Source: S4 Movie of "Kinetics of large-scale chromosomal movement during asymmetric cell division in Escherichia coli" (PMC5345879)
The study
The authors use time-lapse microscopy of live E. coli whose division planes are often misplaced, because three genes that help position the division ring (slmA, minC, zapB) are deleted. They ask how chromosomes are partitioned in such cells and what part the DNA translocase FtsK plays.

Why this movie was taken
It follows a small colony of the triple-deletion strain that also carries the FtsK K997A mutation, which disables ATP binding and DNA pumping by FtsK. Single panel: phase contrast (grey; cells dark) overlaid with HupA-mCherry fluorescence (red), a DNA-binding protein that labels the nucleoids. Cells grow in slow-growth conditions (M9 glycerol, 28 °C) under an agarose slab. The printed clock runs from 0 to 232 min over 30 frames, about 8 min apart if evenly spaced. Scale bar 2 µm.

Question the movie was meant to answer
How do cells of this strain behave over time, and what happens to each cell and its red nucleoid label?

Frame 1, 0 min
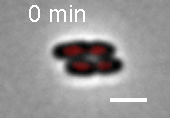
Two short E. coli rods, or two pairs of just-separating sisters, lie side by side and appear to be late in their division cycle. Each row is about 3 µm long and holds two HupA-mCherry-labelled nucleoids, so chromosome segregation is well advanced. Both rows narrow between their nucleoids, which fits septation there, although phase contrast cannot show whether the cytoplasms are already sealed. Faint HupA signal spans the gap in the upper row, perhaps DNA still joining the nucleoids, though blur could also produce it. The upper constriction sits somewhat off-centre, leaving one compartment longer.

Normally, FtsZ assembles a ring at midcell: MinC blocks it near the poles, SlmA blocks it over nucleoids, and ZapB helps tie the ring to the chromosome's terminus region. Without all three, septa can form in the wrong place and close over DNA. FtsK, anchored at the septum, is a hexameric ATP-driven motor that pumps DNA toward the terminus, clearing it from the closing septum and activating XerCD to resolve chromosome dimers. K997A removes the pumping but should leave FtsK's N-terminal division role intact. The test is whether misplaced septa now trap or cut chromosomes, and what becomes of the daughters.

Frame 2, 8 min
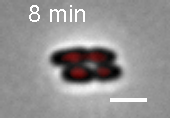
The two rows are now diverging in how completely their chromosomes separate. In the lower row, the nucleoids have drawn apart and become more compact: the gap at the constriction is now essentially free of HupA signal, and the longer nucleoid has shortened into a rounder mass. This suggests the last DNA has left the division site. Pumping by FtsK is not available here, so replication, the cell's other segregation and compaction machinery, and decatenation by topoisomerase IV were probably enough.

In the upper row, HupA signal still spans the constriction, and looks if anything a little stronger than before. Its persistence while the lower gap clears makes blur alone a less likely explanation and favours DNA still lying across the division site. This could be late-segregating terminus DNA, unresolved links or a dimer; one frame cannot distinguish them, nor show that a septum has closed on it. Both rows have elongated only slightly, as expected for slow growth.

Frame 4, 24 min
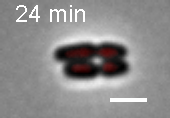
The upper pair is now following the lower pair, more slowly, in clearing DNA from its division site: its constriction has deepened into a clear cleft, and the HupA signal across it has fallen to roughly half its level at 8 min. It has not gone. A thin link, about a quarter as bright as the nucleoids, still joins the two sisters through the cleft. The falling signal favours late segregation over permanent trapping, with topoisomerase IV decatenation and the nucleoids' own pulling apart as likely drivers, since FtsK pumping is absent. But the septum is narrowing while DNA probably still lies in its path, which is when a chromosome would be at risk of being cut.

The lower sisters are also more deeply pinched, with no HupA signal in their gap, so both septation events are advancing, though phase contrast still cannot show that the cytoplasms are sealed.

The long upper nucleoid has stretched along its larger compartment, and the longer lower one has also lengthened again. The rounding I read as compaction at 8 min was thus probably a passing shape fluctuation. All four compartments keep a nucleoid, with no sign of DNA loss.

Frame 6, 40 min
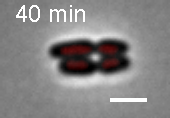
The daughters have moved from finishing division to growing, each with its own nucleoid. In the upper pair, the thin HupA link across the cleft was gone by 32 min, and at 40 min both nucleoids end cleanly on either side. This supports late segregation over permanent trapping, though a DNA strand too thin to resolve, or a cut, remains possible.

Each row has lengthened by roughly 10% in 16 min, the upper to about 4.1 µm and the lower to about 3.7 µm, so all the cells appear to be metabolically active. In the longest cell, the nucleoid has extended with the cell and its HupA signal looks stronger. That fits ongoing chromosome replication, although HupA-mCherry does not measure DNA content directly. The short lower sister's nucleoid, still round at 32 min, is now elongated; this may be reorganisation or reorientation as much as DNA synthesis.

The lower, longer sister keeps DNA-free cytoplasm beside the division site, as expected if its chromosome is no longer held there. No new constriction is visible.

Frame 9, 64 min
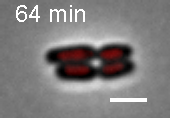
The long upper cell is now reorganising its chromosome unevenly. The dense part of its nucleoid has drawn back from the division site and shifted toward the old pole, while a dimmer extension of HupA signal remains next to the cleft. A two-lobed shape at 56 min has since merged again, so I would not call it sister-chromosome separation, but the dim extension has persisted. It may be a loosely packed chromosome region, DNA held at or trapped by the septum while the bulk pulls away, or DNA being lost after a cut. This weakens my 40 min reading that the clean nucleoid end favoured complete late segregation.

The upper short sister's nucleoid is longer and brighter, and both lower nucleoids have lengthened too, consistent with continuing replication, though HupA signal is not a direct DNA measure. Each row has grown by roughly a tenth in 24 min, with no new constriction, so any chromosome damage has not visibly halted growth.

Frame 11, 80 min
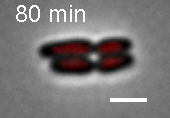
The long upper cell has taken the dim DNA region back into the body of its nucleoid. HupA signal beside the cleft brightened by 72 min, and by 80 min it runs almost continuously to the division-site end, with the densest part near the middle. That argues against progressive loss of cut DNA, so the dim extension I noted at 64 min was more likely a loosely packed region whose compaction or position fluctuated. A nucleoid end tethered at the septum is still possible, as is a small cut.

All four cells keep growing. Each row has gained about 6–7% in length, implying a doubling time of roughly two and a half to three hours, and the nucleoids have broadly lengthened with their cells. This fits continuing replication and chromosome expansion without yet showing separated sister chromosomes. The lower longer sister's nucleoid looks more diffuse, which could be decondensation or a focus change. No new constriction is visible, so the cells still appear to be between divisions.

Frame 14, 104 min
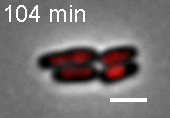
The lower short sister has departed from its neighbours: its chromosome is brightening and rounding up. Its peak HupA signal has doubled since 80 min, with a clear rise from 88 min. The nucleoid has become slightly shorter but wider, an oval in the half nearer the division site, with a DNA-free old-pole end. Because its area has hardly changed, packing alone cannot explain the gain; total signal has more than doubled. More HupA, easier HupA binding or brighter mCherry must contribute. The cell has not stopped growing: it has lengthened from about 2.0 to 2.2 µm, in step with the long upper cell.

In other work, HU-labelled E. coli nucleoids gather into a dense central mass after DNA damage (PMC12462666). A chromosome cut at the septum is therefore possible, which would undercut my 8 min reading of clean clearance here, but no cut was seen and this change is more rounding than collapse. The cell stays phase-dark, arguing against lysis.

In the long upper cell, the nucleoid has been two-lobed since 96 min, with HupA signal still joining the lobes. This fits early sister separation, although a similar shape reversed earlier.

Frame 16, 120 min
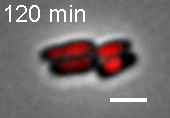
The upper pair has failed abruptly. Between 104 and 112 min their row shrinks from about 5.3 to 4.9 µm, and it is about 4.8 µm by 120 min; both cells' old-pole ends become paler in phase contrast in the same interval. The lower cells stay phase-dark, so focus is an unlikely cause. Sudden shrinkage with paling fits lost turgor and leaking cytoplasm. That both sisters change together suggests a shared insult, or cytoplasms still joined at the cleft; neither is shown.

Their HupA signal jumps over the same 8 min, by about half in peak, and by 120 min has nearly doubled in total. At the earlier growth rate, synthesis could hardly do this, so HupA binding or mCherry brightness probably changed. The short cell's nucleoid is shorter and thicker, its old-pole end still empty. The long cell brightens mostly near the division site, and its lobes have merged, so my suggestion of sister separation was premature.

The lower short cell's nucleoid is rounder still as the cell pivots at the division site, probably because its link to its sister is weak or gone. The lower longer sister stays dim and has not lengthened. Septum-cut DNA or a shared stress such as light damage could explain three affected cells.

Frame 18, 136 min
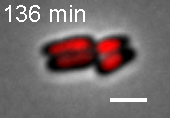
The upper pair is sinking deeper into the abnormal state, while the lower short cell's chromosome has begun to lengthen again. In the upper short cell, HupA signal climbs through 128 min to the top of the displayed range at 136 min, over a still-compact nucleoid with an empty old-pole end. Its long sister brightens too, most strongly near the division site. Neither grows: the row is slightly shorter again, at about 4.6 µm, and its outer ends remain less phase-dark than those of the lower cells, which keeps lost turgor or a leaky envelope the best reading.

The lower short cell's nucleoid stretches a little, from a round mass to an oval, without losing HupA signal, so its rounding is partly reversible. That may mean repair or recovery, but the cell is no longer elongating and its old-pole end remains DNA-free.

The lower longer sister appears to lengthen slightly and keeps an extended, dim nucleoid. Such different fates side by side favour cell-specific damage, such as septum-cut DNA, over uniform light stress, though sensitivity could vary between cells.

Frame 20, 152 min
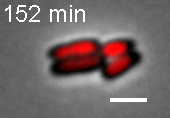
The lower short cell's chromosome is relaxing further, while the upper pair stays arrested. In the lower short cell, the nucleoid lengthens through 144 and 152 min: it is now roughly a quarter longer than at 136 min, slimmer and less densely labelled with HupA, and it reaches back into part of the old-pole end that was DNA-free. Its total HupA signal is nearly unchanged, so the label is being spread out rather than lost. The cell itself has not lengthened, so the chromosome is re-expanding within existing space. In other work, E. coli nucleoids compacted by UV or mitomycin C decompact later (PMC12462666); that is a plausible parallel here, but resumed growth would be stronger evidence of recovery.

The upper sisters neither grow nor shrink further. Their HupA signal remains very strong, still rising in the long cell, over nucleoids that have not relaxed, and their outer ends remain less phase-dark. Their envelopes may be compromised, but no lysis or DNA release is visible.

The lower longer sister gains a few percent in length, and its dim nucleoid extends closer to the division site, so it remains the only clearly growing cell.

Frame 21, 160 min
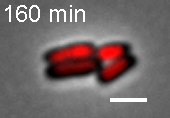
The colony barely changes over these 8 min, apart from the lower short cell, where the chromosome continues to relax. Its HupA signal dims a little more along a slim nucleoid that now runs through most of the cell, still leaving a DNA-free tip at the old pole. The cell has not measurably lengthened, so this remains reorganisation of the chromosome without proof of resumed growth. The dimming probably reflects looser packing or less bound HupA rather than DNA loss, since the nucleoid stays continuous and bleaching alone would also have dimmed the upper pair.

The upper sisters hold their arrested state: the short one keeps its compact, intensely HupA-labelled nucleoid and empty old-pole end, and the long one stays densest near the division site. Neither has lysed. The lower longer sister keeps its dim, extended nucleoid, and any growth is too small to resolve here. The persistence of these differences between cells still fits cell-specific damage, though no chromosome cut has been seen.

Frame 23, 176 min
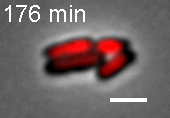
The lower short cell's chromosome has stopped relaxing. Its nucleoid, which had been lengthening since 136 min, holds at about 1.4 µm with a DNA-free tip at the old pole. HupA signal rises about a tenth, too little to call renewed compaction, and the cell itself has not lengthened. Relaxation has thus not led on to growth, which weakens my reading of 152 min that it meant repair; the chromosome may have reached a steady state in a stalled cell.

The upper sisters remain arrested. In the long one, strong HupA signal reaches further along the nucleoid from the division-site end. The short one is starting to tilt, having turned by more than ten degrees since 160 min, with its old-pole end still empty. Neither has lysed.

The lower longer sister still appears to grow by a few percent, its division-site end and dim nucleoid edging into the space between the two short cells, which probably levers the upper one round. It remains the only cell with signs of growth. Its free side shows the faintest flattening near the middle, perhaps the start of a constriction, but too slight to be sure.

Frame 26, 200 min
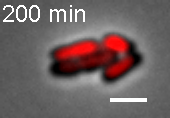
The lower longer sister is now clearly the growing cell and seems to be starting its next division cycle's late steps. It has lengthened by very roughly a tenth in 24 min, pushing its division-site end between the two short cells. The upper short cell tilts further as this happens and its cleft with its sister widens, so it is probably being levered aside rather than moving through its own growth. The slight flattening on the growing cell's free side has deepened steadily, roughly doubling since 176 min, into a shallow dent. A pale spot has appeared opposite it, between this cell and the long upper one. Indentation on both sides favours an early constriction over bending around neighbours. Its dim HupA signal looks uneven, with a denser part toward the division site, which could be segregating chromosomes, though light from the bright neighbour blurs this.

The upper sisters remain arrested. In the long one, strong HupA signal now reaches most of the nucleoid, so the abnormal state has spread toward the old pole without lysis. The lower short cell neither grows nor changes its nucleoid, which fits a stalled state.

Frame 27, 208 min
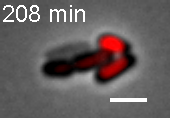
The long upper cell has lysed. Within 8 min it loses its phase-dark cytoplasm and all visible HupA signal, leaving a pale, rod-shaped ghost. Its envelope has evidently failed and its contents escaped, while the wall still holds a rod shape. The HupA loss could mean that DNA spilled out or that HupA came off it; in other work, burst E. coli can leave shaped ghosts that keep their DNA (PMC3869158). Lysis supports the earlier suspicion of a failing envelope; septum-cut DNA remains a possible cause, but the initial lesion was never seen.

The lower longer sister is dividing: the dent seen at 200 min is now a clear constriction on both sides, with a nucleoid in each half. Its inner end is hidden between the short cells, so how central the constriction is cannot be judged. The chromosome share looks unequal: the old-pole compartment, about 1.7 µm long, holds a small nucleoid with roughly a quarter of its sister's HupA signal. A faint HupA link crosses the constriction, so DNA may still lie in the septum's path. Losing its neighbour's glare also makes these nucleoids clearer.

The two short cells remain arrested but phase-dark, with their nucleoids intact.

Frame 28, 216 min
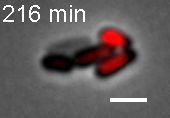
The lower longer sister is completing its second visible division. Its constriction has deepened into a narrow cleft, and the old-pole daughter has swung to a new angle, so the two halves now meet at a kink. The septum is therefore probably closed or nearly so, with cell-wall splitting leaving a flexible joint, although phase contrast cannot show sealing.

In the old-pole daughter, the nucleoid has drawn back from the division site, and the faint HupA link that crossed it at 208 min is no longer visible. This favours DNA clearing the septum without FtsK pumping. However, this nucleoid is small and much dimmer, with only about a fifth to a quarter of the HupA signal seen in its sister, whose nucleoid still reaches almost to the cleft. Unequal partition or a cut chromosome therefore remains a real possibility; glare from the bright short cells and a focus difference could exaggerate the contrast.

The lysed cell persists as an empty ghost. Both short cells remain phase-dark and arrested, their nucleoids essentially unchanged.

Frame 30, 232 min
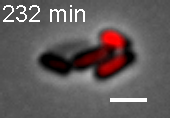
The two new daughters of the lower longer sister are finishing their separation. The cleft has sharpened and the old-pole daughter has swung further, so the kink is steeper. Probably only a small wall link remains between the poles, and growth against the wedged neighbour is bending it. The old-pole daughter has not measurably lengthened, but its small nucleoid has stretched a little into a thin strip just under 1 µm long that lies nearer the division site than the old pole, with no HupA signal across the cleft. That fits a chromosome expanding after division. It still carries only about a quarter of its sister's HupA signal, so an unequal or cut DNA share remains possible. Its sister's nucleoid still reaches close to the cleft.

The two short cells stay arrested and phase-dark, with compact HupA in the upper one, and the ghost persists.

By 232 min, one of the four initial compartments has divided, one has lysed and two have stopped growing. Loss of FtsK pumping thus does not block every division here, but this movie alone cannot show that septum-cut DNA caused the failures.

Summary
In *E. coli*, MinC, SlmA and ZapB help place the FtsZ ring, and FtsK pumps leftover DNA out of the closing septum. This strain lacks all of these activities, so segregation must rely on replication, other segregation machinery and topoisomerase IV. From 0 to 40 min, two pairs of sisters deepened their constrictions. HupA-labelled DNA cleared the lower division site by 8 min and the upper one only by 32 min. The colony then grew steadily until 104 min.

From 88 to 104 min the lower short cell's nucleoid brightened and rounded up. Between 104 and 112 min both upper sisters suddenly shrank, together by about 8% in length, paled at their old poles and brightened in HupA; by 120 min growth had stopped or was stopping in all three cells. The lower short cell's nucleoid relaxed from 136 to 160 min, but the cell did not resume growth. The long upper cell lysed between 200 and 208 min, leaving a rod-shaped ghost. The lower longer sister kept a dim, extended nucleoid, grew, began to indent at about 176–184 min, constricted clearly by 208 min and had nearly separated daughters by 232 min.

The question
The movie answers what happens to each cell clearly, but the cause only partly. Of four starting compartments, one divided into two daughters that both hold HupA signal, though the old-pole daughter has only about a quarter of its sister's (208–232 min). One lysed and lost its signal (208 min), and two stopped growing with bright nucleoids but had not lysed (compare 64, 136, 176 and 232 min). Division without FtsK pumping is therefore possible, but cell failure is common in this small colony.

DNA cut by misplaced septa could explain the failures, and the upper pair's late-clearing DNA (0–24 min) fits that. No cut was seen, however. In the companion movie of the strain with active FtsK, a small colony keeps growing and dividing for over 370 min without lysis, but light exposure may differ, and one colony of each cannot give a failure rate.

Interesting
1. HupA signal rose strongly in all three failing cells, nearly doubling within 16 min in the upper pair as they shrank. That is probably too fast for new synthesis, so it could report changed HupA binding, DNA damage or a leaky envelope. The link with arrest is clear here; its cause is uncertain. Combine a DNA stain, a RecA or SOS reporter and a permeability dye, and vary light dose.

2. Sisters of the lower pair had opposite fates, whereas both upper sisters failed in the same 8 min. In recB mutants, septum-linked breakage loses terminus DNA in one daughter only (PMC5638614), which could fit the lower pair; joint failure may mean a shared insult or an unsealed septum. This is speculative. Track *ori* and *ter* loci with a double-strand-break marker and a cytoplasmic label, in strains with and without active FtsK.

3. The lower short cell's nucleoid relaxed without growth resuming, so chromosome relaxation and recovery may be separable. The relaxation is secure: the nucleoid lengthened by about 40% with its total HupA signal unchanged. Its meaning is not. Longer imaging with a growth or membrane-potential reporter would show whether the cell is stalled, repairing or dying.

